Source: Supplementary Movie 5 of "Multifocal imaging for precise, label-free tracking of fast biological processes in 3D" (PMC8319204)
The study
The authors combine dark-field microscopy with an adapter that records four focal planes at once on one high-speed camera, and use how blurred an object looks in each plane to work out its depth. They apply this to unlabelled beads and to human and sea urchin sperm.

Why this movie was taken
It is an example recording of one human sperm swimming freely in a 150 µm deep chamber, unlabelled, at ×32 and 500 Hz. Top: 3D view of the four focal-plane images (purple, orange, green, red), with the reconstructed flagellum as a blue line and the sperm head position as a yellow sphere; the vertical arrow is labelled 20 µm. Bottom: a single focal-plane image, shown in orange with the cell image in white, with the flagellum traced in 2D (blue). The colours mark planes and tracing, not fluorescence. The printed clock runs from 0.000 to 1.996 s.

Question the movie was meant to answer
How do the position of the cell and the shape of its flagellum change over time, both in the image plane and in depth?

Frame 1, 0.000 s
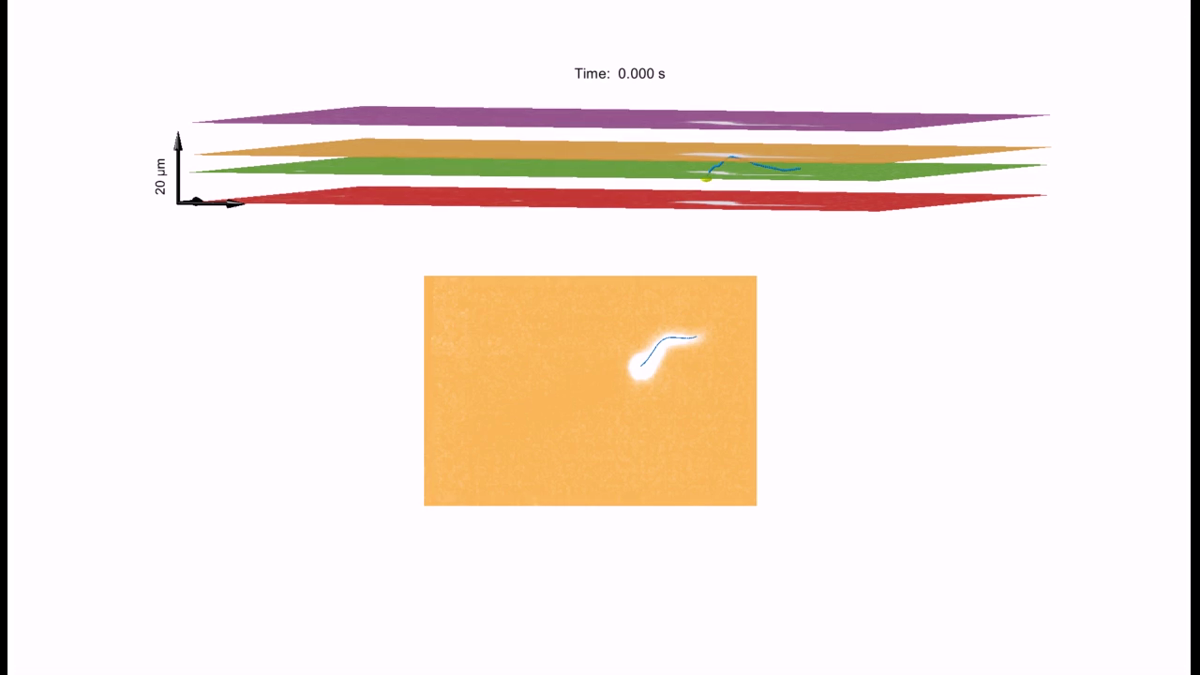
A single human sperm is caught here partway through a flagellar beat. It has a dense head carrying the packed paternal DNA, a mitochondria-wrapped midpiece and a whip-like flagellum, about 50 µm long in human sperm generally. Inside the flagellum, dynein motors use ATP to slide the microtubule doublets of the 9+2 axoneme past each other. Because the doublets are anchored at the base and linked along their length, sliding becomes bending, and the bends travel toward the tip. At this scale viscosity dominates and the cell cannot coast, so thrust depends on the waveform from moment to moment. A beat that leaves its plane can also roll the cell and steer it, and the recording tests this by following depth as well as in-plane shape.

At this instant the flagellum holds a shallow S-shape in the image plane, running obliquely from the head and then bending to a nearly straight distal part. The reconstruction also arches in depth, rising several micrometres above the head before descending distally, so the bend is not confined to the image plane. The head scatters strongly, and glare and defocus exaggerate its size. One frame cannot show bend propagation, rolling or swimming direction, though the cell would be expected to advance head first.

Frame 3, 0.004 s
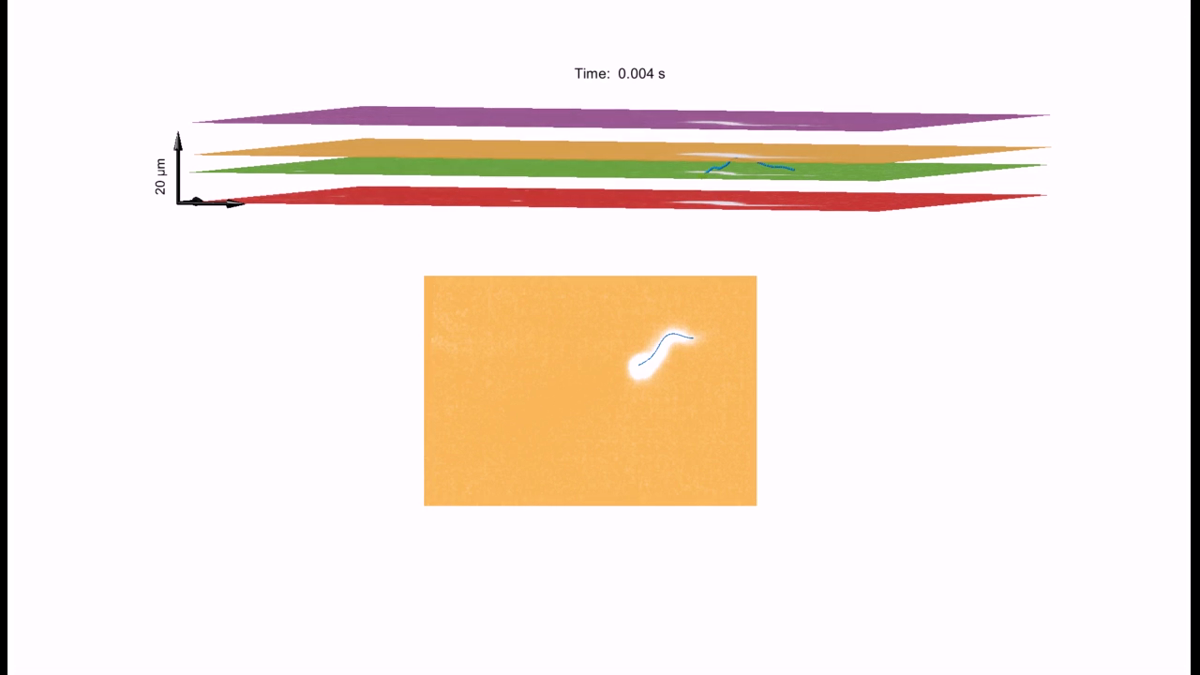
The flagellum is deepening its S-shaped wave, with active sliding in the axoneme probably building a new bend close to the head while the existing opposite bend moves on. In 4 ms the nearly straight stretch behind the head has become curved. The mid-flagellar bend has sharpened and its crest sits slightly farther from the head, while the distal part, almost flat before, now slants back down from it. This fits tipward bend propagation, although one short step cannot give a wave speed. Dynein activity presumably differs between opposite sides of the axoneme, producing the two opposing curvatures.

The depth arch persists, but the flagellum climbs less steeply from the head, so the out-of-plane shape is changing too; the gap in its trace is where an image plane hides it. The head barely moves in the image plane, as expected over a small fraction of a typical 10–20 Hz human sperm beat. Rolling cannot yet be judged.

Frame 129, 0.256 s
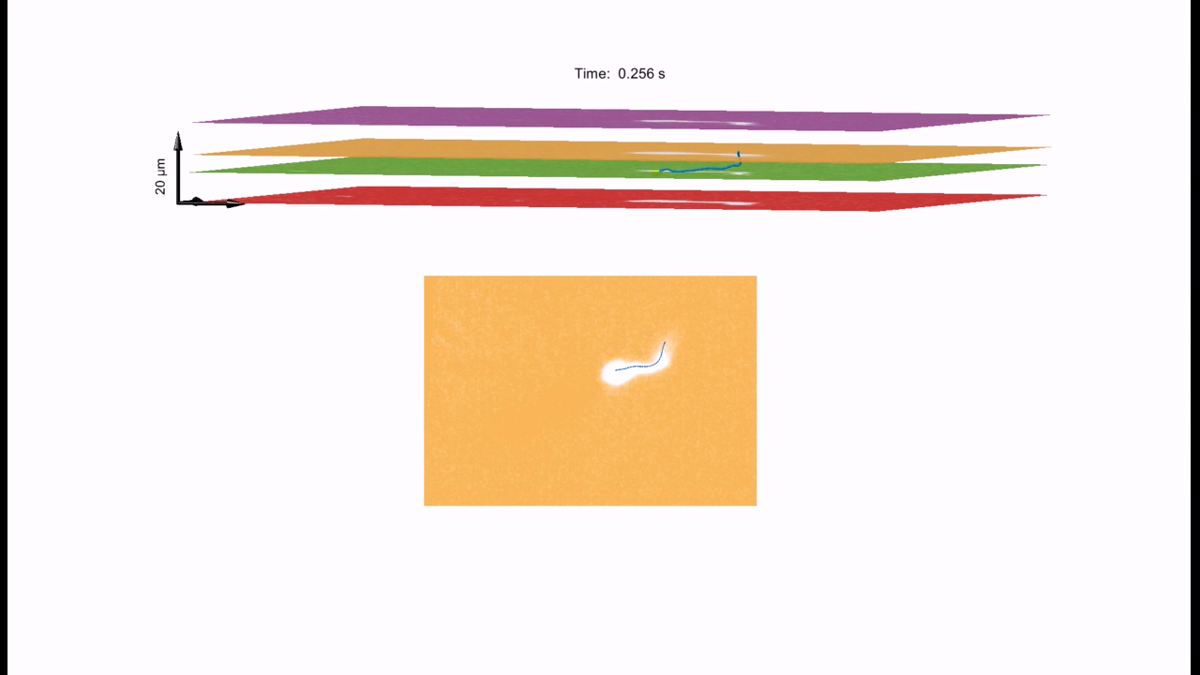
The sperm has run through repeated flagellar beats and swum head first. The flagellum has alternated between opposite bends, and a shape much like the one at 0.004 s reappeared about 0.21 s later. That interval need not be a single beat. Now the distal flagellum hooks sharply to the side opposite its 0.004 s bend, as expected if dynein activity switches between opposing sets of axonemal doublets. The head has advanced by roughly 40% of the traced flagellum's length, wobbling slightly, probably because the beat's sideways forces rock it. This net progress fits thrust from tailward waves.

Out-of-plane bending also varies through the beat. The earlier arch has given way to a proximal flagellum lying near head level and a distal end rising steeply, by about 5 µm. The hook points toward the viewer in the oblique view, which would lower it slightly, so this rise is true out-of-plane bending, subject to depth error near the dim tip. The head bobs by a couple of micrometres at most, so the distal flagellum lifts without the cell visibly climbing. Rolling could contribute, but remains unproven.

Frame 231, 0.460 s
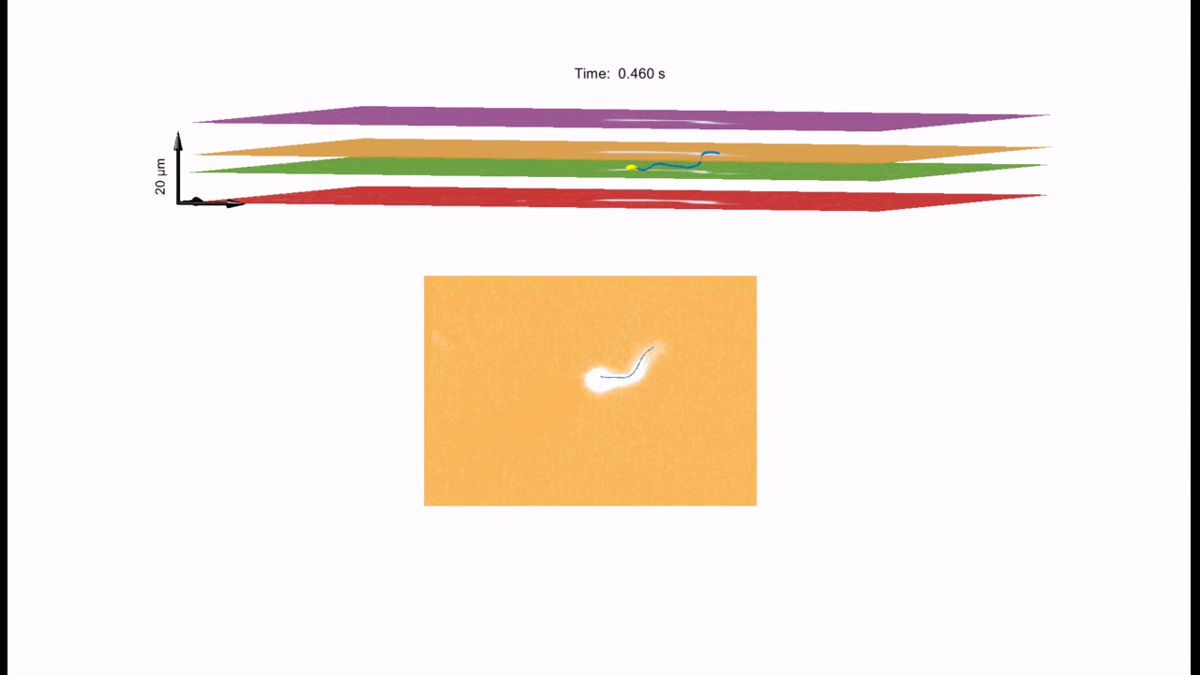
The sperm keeps swimming head first with a largely repeating but non-planar beat. The head advances by about another 30% of the traced flagellum's length. The hooked shape at 0.256 s returns at 0.360 s, and the straighter one at 0.288 s returns at 0.392 s. In both pairs the depth profile returns too, suggesting that axonemal bending in and out of the plane is coupled. The roughly 0.21 s recurrence noted earlier therefore probably spans two of these 0.104 s intervals, each of which may itself hold more than one beat.

When the flagellum looks almost straight in the image plane, it undulates by several micrometres in depth, so bending is redirected, not lost. Dynein activity spreading around the doublets, or axonemal twist, could produce this. Whole-cell rolling linked to the beat remains possible. At 0.460 s the in-plane bend is gentler, and the distal flagellum climbs, then levels off. The head emerges slightly above its focal plane, which is too small a shift to call sustained climbing.

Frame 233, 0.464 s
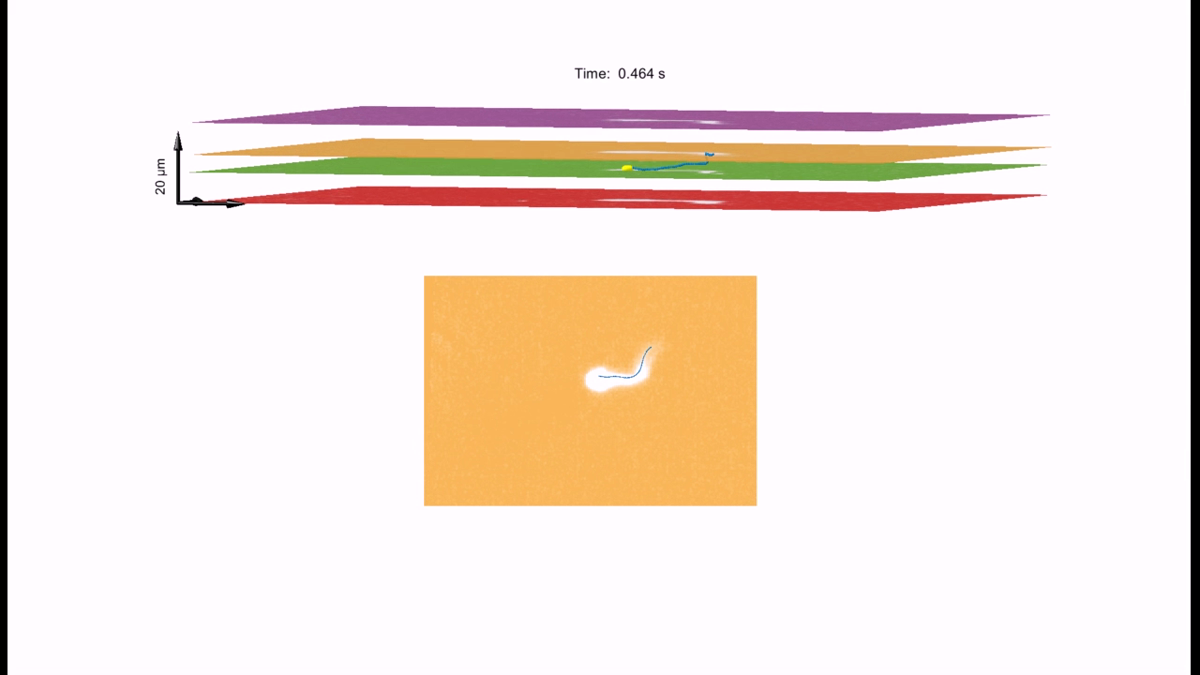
The flagellum is passing its main bend tailward, as expected when the zone of active doublet sliding moves along the axoneme. In 4 ms the crest has shifted roughly a tenth of the traced length farther from the head. The bend has also tightened, so the distal flagellum now turns more steeply to the side, while the tip itself stays in nearly the same place. A faint curve in the proximal stretch may be the start of the next bend. The head's slight advance is too small to be a reliable speed.

The depth profile changes too. The proximal undulation seen at 0.460 s has smoothed into a gradual climb, with an abrupt rise left near the tip. A bend moving tipward out of the plane could explain this. The sideways distal bend points toward the viewer, which would slightly hide such a rise rather than create it, although depth error near the dim tip may contribute. The head stays near the same depth, so whole-cell climbing is not evident and rolling remains unresolved.

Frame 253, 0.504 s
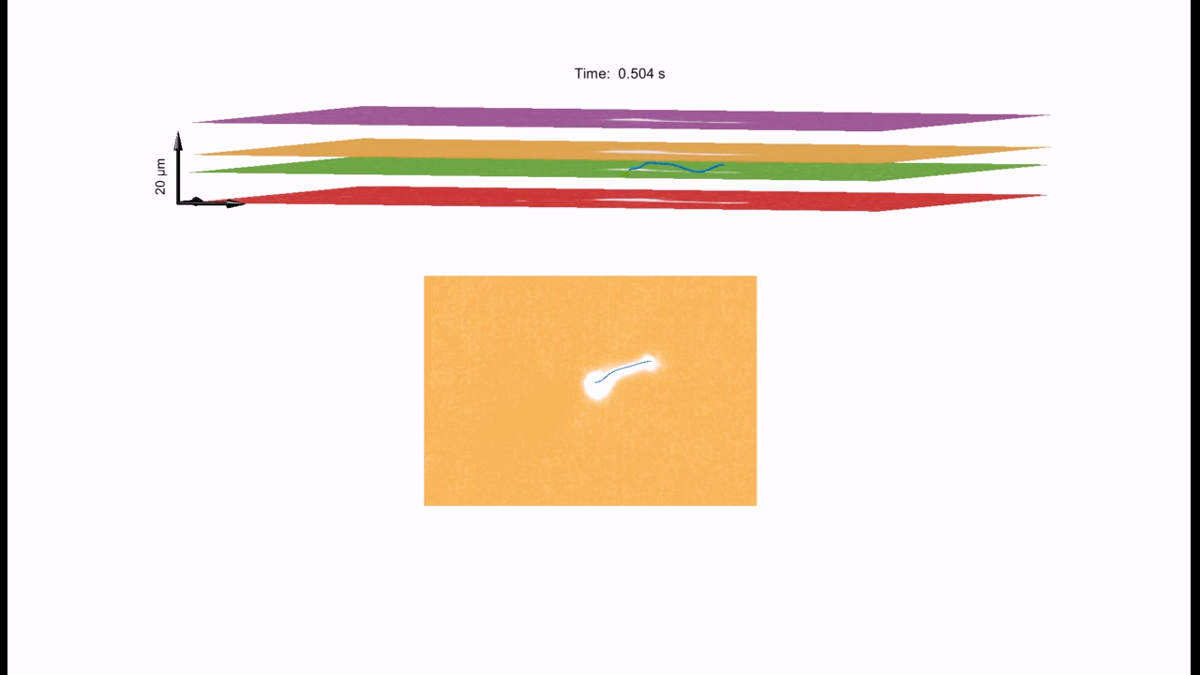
The sperm runs one bend off the end of its flagellum and sends an opposite bend after it, the alternation expected when dynein activity switches between opposing doublets. By 0.472 s the main bend is near the tip, and at 0.480 s only a small terminal hook remains while the opposing arch grows in mid-flagellum. That arch moves distally and is nearly gone by 0.496 s. Two opposing bends passing this quickly suggest that the 0.104 s repeat holds more than one beat; the hook at 0.464 s and straightening at 0.496 s both fit that repeat.

In depth, a trough travels from the proximal third to near the distal quarter between 0.480 and 0.504 s, with a raised arch behind it. The flagellum is by then almost straight in the image plane, so this is mostly true out-of-plane bending and shows depth waves travelling tailward too. The head dips slightly, recovers and dips again, advancing little: rocking, probably from reaction forces, rather than sustained climbing. Rolling remains possible.

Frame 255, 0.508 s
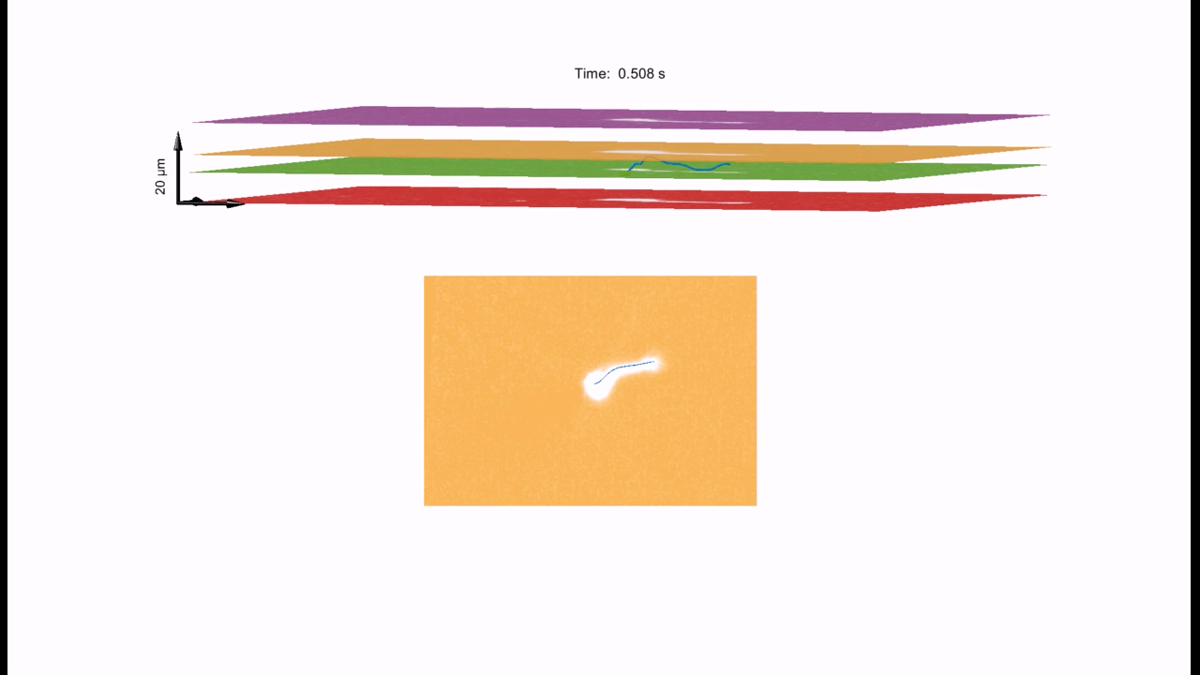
The sperm is starting the next in-plane bend while the flagellum still undulates in depth, probably because dynein-driven sliding has built up on one side of the proximal axoneme. The nearly straight flagellum of 0.504 s now has a clearer elbow about a third of the way along, and the part beyond it lies at a shallower angle. The tip swings only slightly, so the change is mainly a local increase in curvature rather than the whole flagellum pivoting.

In depth, the proximal arch has risen by roughly 1.5 µm; the break in its trace is only an image plane hiding the crest. The trough beyond it is shallower and broader but has hardly moved along the flagellum, so this step alone does not show the depth wave advancing. The arch and elbow grow together in the same region, consistent with coupled bending in both directions. The head stays nearly still, giving no evidence of climbing or rolling.

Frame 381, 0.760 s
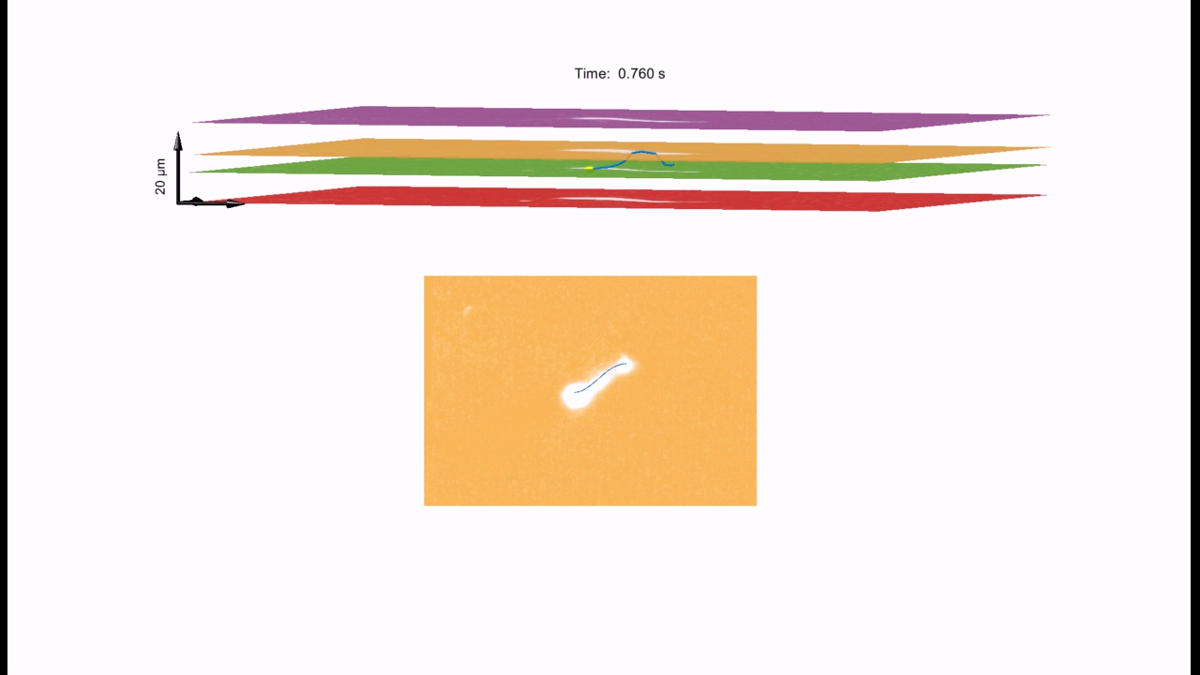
The sperm keeps swimming head first, gaining nearly two-fifths of its traced flagellum's length while its bending shifts between the image plane and depth. At 0.632 and 0.676 s the distal flagellum hooks sharply to opposite sides in the plane, yet its depth profile is relatively shallow: almost flat at 0.632 s, and climbing gently with a rise at the hook at 0.676 s. At 0.552 and 0.760 s the flagellum is straighter in plane but arches by about 5 µm in depth, most clearly now, when it climbs from the head, crests past mid-length and descends to the tip.

This alternation strengthens the idea that bending is redirected. A fairly flat beat carried round by a rolling cell would produce it, as would dynein activity circulating around the axoneme. The hook at 0.676 s fits the 0.104 s repeat, but 0.508 and 0.720 s have similar in-plane bends and different depth profiles, so the coupling is not exact. The head bobs slightly without sustained climbing, so the thrust appears mainly lateral.

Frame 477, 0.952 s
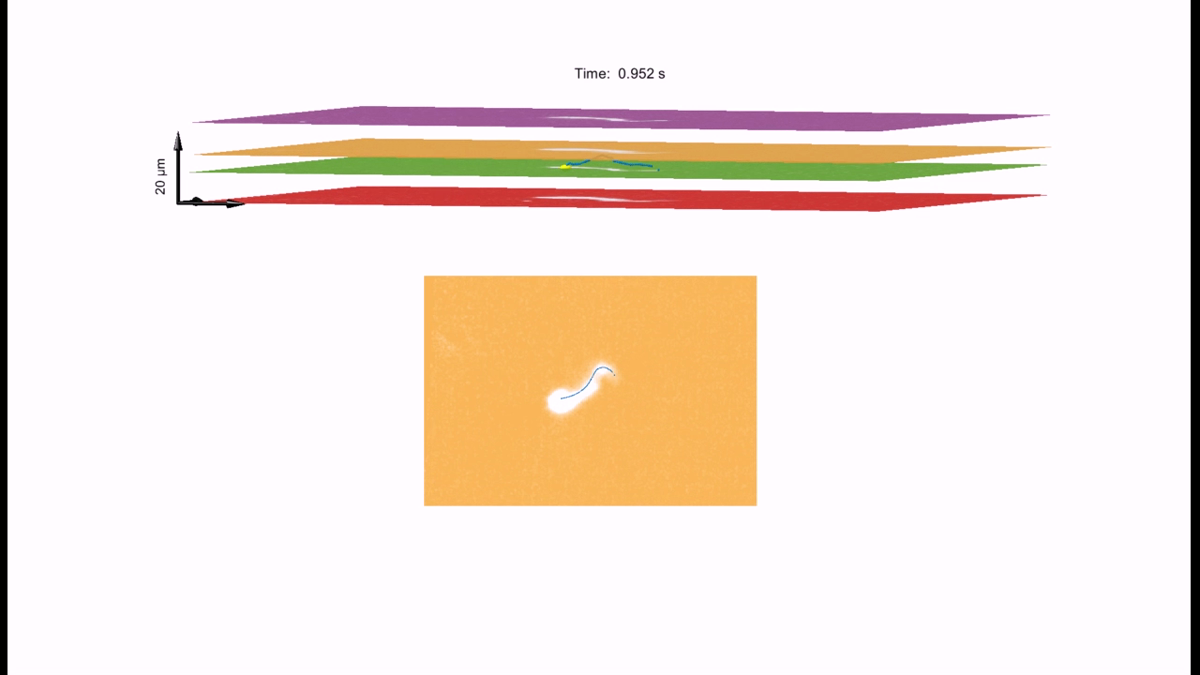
The sperm keeps swimming head first, gaining roughly a quarter of its traced flagellum's length, while opposite bends alternate in a nearly repeating three-dimensional beat. The flagellum hooks sharply to one side at 0.792 s and again at 0.888 s, both times dipping in depth near the head and then climbing distally. At 0.952 s it hooks the other way, with a low proximal arch and a descending distal part. Dynein activity has presumably switched sides, and the paired reversal in depth suggests a tilted or twisted beat, or one carried round by rolling. The oblique view works slightly against these rises and falls, so it does not create them.

The pronounced climb at 0.792 s shows that a sharp in-plane hook need not go with a shallow depth profile. From 0.760 to 0.856 to 0.952 s the depth arch lowers as the terminal hook grows. Sampling slightly ahead of the 0.104 s repeat could cause this, as could slow rolling. The head stays near the same depth.

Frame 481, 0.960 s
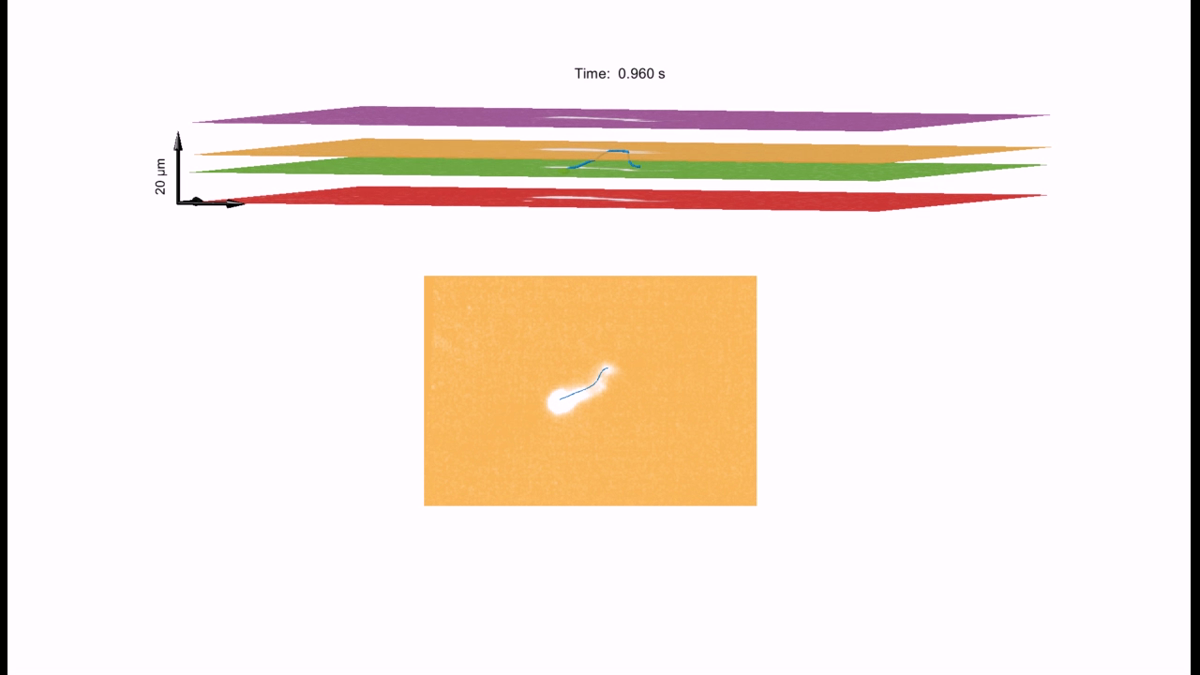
The sperm is sending its terminal in-plane bend off the flagellum while the bend behind it moves tailward, the sequence expected as zones of dynein-driven sliding travel along the axoneme. Over 8 ms the proximal stretch straightens, the mid-flagellar bend shifts distally and the end hook almost disappears. Some of that loss is the dim tip escaping the tracing, since faint scattered light still extends beyond the traced end.

In depth, the low arch grows by roughly 2 µm, its crest moves away from the head, and the flagellum beyond it drops steeply. Bending thus builds out of the plane as the in-plane hook fades, although the oblique view and depth error may exaggerate the drop. This quick return toward the arched shape at 0.760 s, close to two 0.104 s repeats earlier, favours beat phase over slow rolling for the low arch at 0.952 s. The head dips slightly, probably a reaction to the bending, with no clear advance.

